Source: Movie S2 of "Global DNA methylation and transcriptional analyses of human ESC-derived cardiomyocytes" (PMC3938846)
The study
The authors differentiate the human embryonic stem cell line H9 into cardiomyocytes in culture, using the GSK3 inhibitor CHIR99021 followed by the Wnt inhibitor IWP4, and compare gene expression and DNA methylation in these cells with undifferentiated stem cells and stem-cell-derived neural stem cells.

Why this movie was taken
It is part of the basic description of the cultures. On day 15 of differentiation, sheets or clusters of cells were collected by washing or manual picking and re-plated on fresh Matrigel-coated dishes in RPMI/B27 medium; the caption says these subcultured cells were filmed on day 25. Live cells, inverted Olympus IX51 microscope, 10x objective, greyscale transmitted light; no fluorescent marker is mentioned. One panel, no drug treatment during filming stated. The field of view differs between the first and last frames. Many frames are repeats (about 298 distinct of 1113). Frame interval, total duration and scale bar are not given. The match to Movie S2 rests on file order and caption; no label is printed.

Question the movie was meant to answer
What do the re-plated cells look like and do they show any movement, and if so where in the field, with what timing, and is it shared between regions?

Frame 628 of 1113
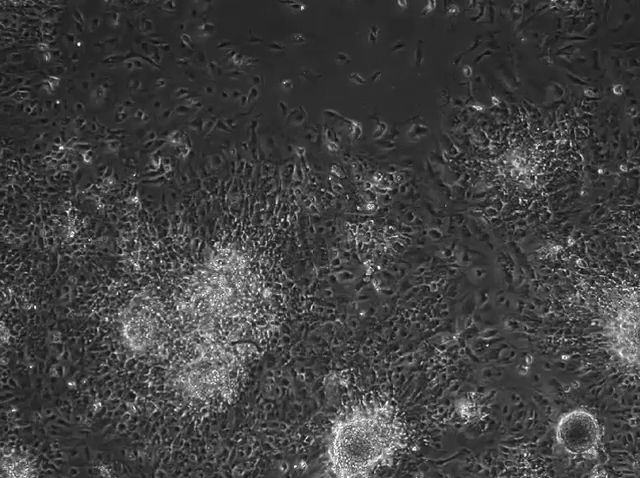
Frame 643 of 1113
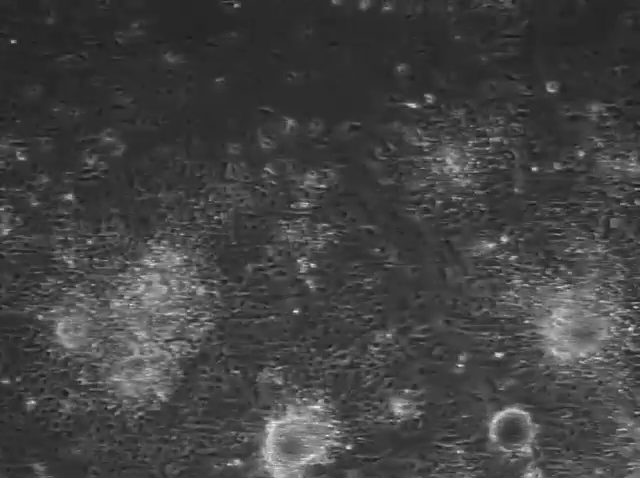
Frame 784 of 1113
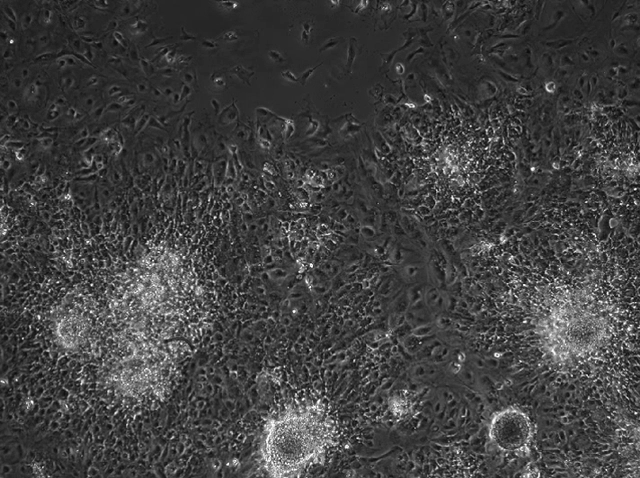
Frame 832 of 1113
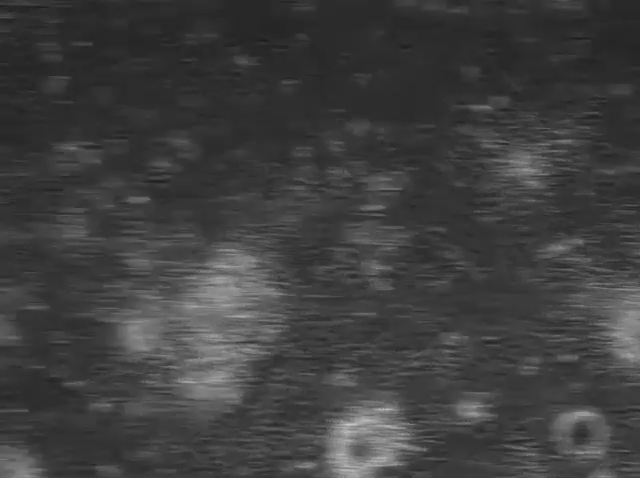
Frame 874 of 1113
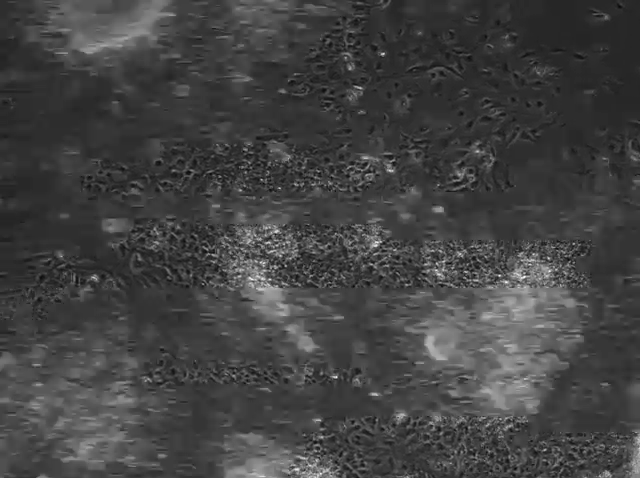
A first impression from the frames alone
Ring moves early in the beat and relaxes before its neighbours. In both third-territory beats the ring shifts early and regains most of its position (by about 795 in the second) when the core-and-halo mound is only near its peak. The sheet outside it barely moves, and the side next to the attached cluster shifts most. A passive cyst pulled through the sheet should follow the mounds' time course. Inference: contractile cells lie in the wall or in the cluster, possibly making a small beating vesicle with a briefer twitch. It could also be moved back early by a later contraction pulling from the other side.

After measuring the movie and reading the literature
Small ring squeezes itself during each beat
In a dish of beating heart cells grown from stem cells, one small round ring narrowed by about 2% in all four beats measured, apparently by its own contraction, and reopened while larger mounds nearby were still contracted, although a few other small patches were just as brief.

No test here shows which cells contract or why the ring reopens early: there is no stain, calcium, voltage or cutting experiment. What follows concerns one ring, four beats.

The first reader saw a ring shift early and return before its neighbours. In the third stage position this holds in both beats. The ring falls to half its movement at 711 and 795, the bottom mound at 721 and 805, the left mound at 725 and 809.

The motion is different from that description. The ring narrows rather than slides, by 2.1% and 2.0%, with all eight sectors moving inward. The same ring, identified by its attached cluster, is half visible in the second stage position and narrows there by 1.8% and 2.0%. An independent radial match agrees in both beats, while a flat-sheet control gives nearly zero. So narrowing is seen in 4 of 4 beats. In both positions the rim beside the attached cluster moves least, making the cluster a poor motor.

A towed cyst should be squeezed along with its surroundings. The annulus around it stays nearly unstrained while the ring is fully narrowed. I infer that the ring contains contracting cells.

The "briefer" part is weaker than it looked. Ring half-width is 10-12 file frames against a median of 16-18 for patches shrinking more than 1.5%. But 3 of 48 such patches in the third position and 5 of 65 in the second were equally brief in both beats. Release before all other patches shrinking over 1% holds only in the third position (0 of 120 as early); in the second, 14 of 165 were as early. Real images arrive about every four frames, so the gap is one or two images.

Why it ends early is undecided. Surrounding tissue becomes stretched in the same images in which the ring reopens. That fits a short twitch, or neighbours pulling the ring open; other domes visibly overshoot, the ring does not clearly do so. The rim also dims by 6% at peak, so lift or tilt may contribute. Hollowness is unknown.

Neither other movie contains such a ring, although S3 shows regional relaxation differences. The source paper says only that sheets contract, and Figure 1 shows stained flat cells. The nearest opened work, PMC4700458, already reports regionally different action potential durations in such clusters; beating microchambers and chambered organoids are also known. What remains is one small mechanical example. Troponin sections, voltage or calcium imaging at known frame rate, and cutting the ring free would decide it.

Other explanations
These mix where force arises with why release is early, so they do not sum to 1.
1. Passive cyst towed by mounds: about 6%. Against: concentric narrowing, little translation, no annulus compression.
2. Active ring pulled open early by later-contracting neighbours: about 45% as main cause of the early release. For: annulus stretch grows as the ring opens; other domes overshoot (+0.3 to +1.1%). Against: ring shows no clear overshoot (-0.09 to +0.05%). Timing cannot separate it from a short twitch.
3. Intrinsically shorter twitch: about 40% as main cause.
4. Attached cluster as the motor: about 7%. Against: nearest rim moves least.
5. Focus or out-of-plane change as a major part of the narrowing: about 15%. For: rim dimming. Against: texture and sectors track inward reproducibly.
6. Codec or repeated frames: under 5% for the narrowing itself (control near zero), but real limit on duration.

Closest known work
Nearest: PMC4700458 (passages opened): optical mapping of clusters from human embryonic stem cells; action potential duration differs among clusters and between regions within them at one pacing rate. Same: neighbouring regions under one rate last different times. Differs: electrical, not mechanical; no ring.
PMC4503387 (passages opened): Wnt-modulated, confined cultures (including H9) form beating 3D microchambers with small cell-free regions; contraction mapped. Differs: patterned; no comparison with a surrounding sheet.
PMC9773542 (passages opened): chambered cardiac organoids from hESCs, fractional shortening measured. Differs: free organoids.
PMC7511828 (passages opened): hiPSC-cardiomyocyte sheets with motion vectors and relaxation-initiating areas. Differs: flat sheet.
PMC5805275 seen in search only.
Left as new: only that one spontaneous small ring within a sheet narrows concentrically and briefly.

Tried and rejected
Passive dragging (annulus test; rejected). Attached cluster as motor (sector test; rim beside it moves least). My earlier claim that the ring is the shortest contraction in the field: rejected by the patch survey. "Relaxes first" in both positions: rejected for the second. Ring as sole initiator: onset shared with right mound and with many second-territory patches. A general rule that rings or domes are brief: field 4 dome half-width 14, its smaller ring 14-16, field 1 domes 20-22. The left-mound strain disc sat on a stretching region, and field 4 mound R gave a half-width of 6 on only -0.5% strain; neither used as comparator. Second-beat durations in a check were contaminated by stage motion. Checks did not finish printing; rerun as 18, 19 and 38.

